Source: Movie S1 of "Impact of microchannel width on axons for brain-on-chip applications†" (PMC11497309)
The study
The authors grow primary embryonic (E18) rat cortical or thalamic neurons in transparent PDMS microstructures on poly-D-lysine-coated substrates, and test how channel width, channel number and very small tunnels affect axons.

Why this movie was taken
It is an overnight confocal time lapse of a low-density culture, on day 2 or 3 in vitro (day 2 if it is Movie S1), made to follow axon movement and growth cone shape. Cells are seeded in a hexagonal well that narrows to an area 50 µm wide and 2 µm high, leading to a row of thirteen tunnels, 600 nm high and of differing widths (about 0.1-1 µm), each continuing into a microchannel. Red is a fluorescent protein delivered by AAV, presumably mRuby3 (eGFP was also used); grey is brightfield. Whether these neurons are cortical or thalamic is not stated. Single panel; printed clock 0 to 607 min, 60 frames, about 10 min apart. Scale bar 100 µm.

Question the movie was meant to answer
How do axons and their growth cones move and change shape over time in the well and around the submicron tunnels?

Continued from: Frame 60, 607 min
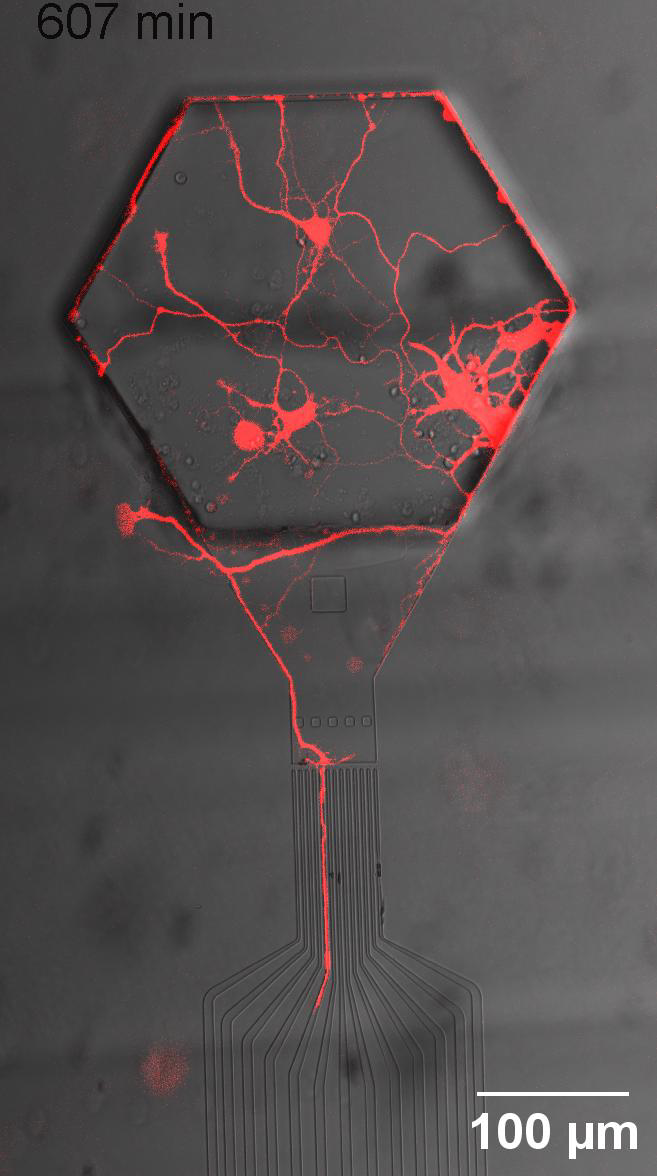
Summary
Axons grow when actin-driven protrusions grip the substrate and microtubules advance behind them; tips that lose grip stall or retract. At 0 min the leading axon has followed the funnel wall to just short of the tunnels. It explores along the end wall, sends a process through a submicron opening by 113 min, loses detectable signal there by 123 min and re-enters faintly by 133 min. After fitful advance to about 40 µm past the wall (195 min), it grows steadily to just over 110 µm by 278 min, then slows, with setbacks of about 8 µm, to about 134 µm by 360 min. The channel bend brings larger gains and losses: about 180 µm at 515 min, 155 µm at 545 min and 163 µm at 607 min. The shaft through the tunnel stays continuous, so setbacks are confined to the tip. A second growth cone on the opposite funnel wall enters the narrow area (206-236 min) and withdraws. Meanwhile, in the well, neurites follow walls, branch, extend and retract independently, while labelled somata stay largely anchored and one speckled cell loses its label.

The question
The movie answers partly. The growth cone is compact at 0 min, spreads at the end wall by 30 min, and becomes slender in the channel (195-278 min). Entry takes more than one attempt (in at 113, out at 123, back from 133 min), and the bend is repeatedly gained and lost (391-607 min). In the open well, tips can fan out, as the left neurite's does by 545 min. Thus an axon can pass a submicron tunnel and keep growing, with its cone shape fitting the space. However, only one labelled axon visibly crosses, so the movie cannot show how width affects entry, and ten-minute sampling misses filopodial dynamics.

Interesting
1. Protrusions reappear at the tunnel mouth late (briefly at 555 min, sustained from 576 min), where the growth cone had paused early. Many cortical branches arise from an already established shaft (PMC10987652), and in another movie of this study fine side processes also grow along the end wall after an axon has passed its tunnel. This may therefore be a delayed collateral, perhaps favoured by the entry point. Confidence is moderate at best, because a follower axon could look alike. Two-colour sparse labelling with faster imaging of actin and microtubules would distinguish them.

2. The leading axon slows from roughly 50 to a net 16 µm/h before reaching the bend, when short retractions (319 and 339 min) begin to interrupt its advance. The slowing is clear, but its cause is not; adhesion, supply or an intrinsic growth rhythm could limit it. Longer straight channels, varied coatings and live microtubule-tip markers would test these.

3. The lower neuron's reach toward the cluster repeatedly fades and brightens along much the same path (30-607 min), and a second, lower thread overlaps a cluster neurite from 473 min. The neuron may be following adhesive remnants, unlabelled neurites or attractive signals, or simply exploring by chance; some fading may be a process too thin to detect. Confidence is low. Label all neurites, compare reach directions with random expectation, and alter local cues or coating.

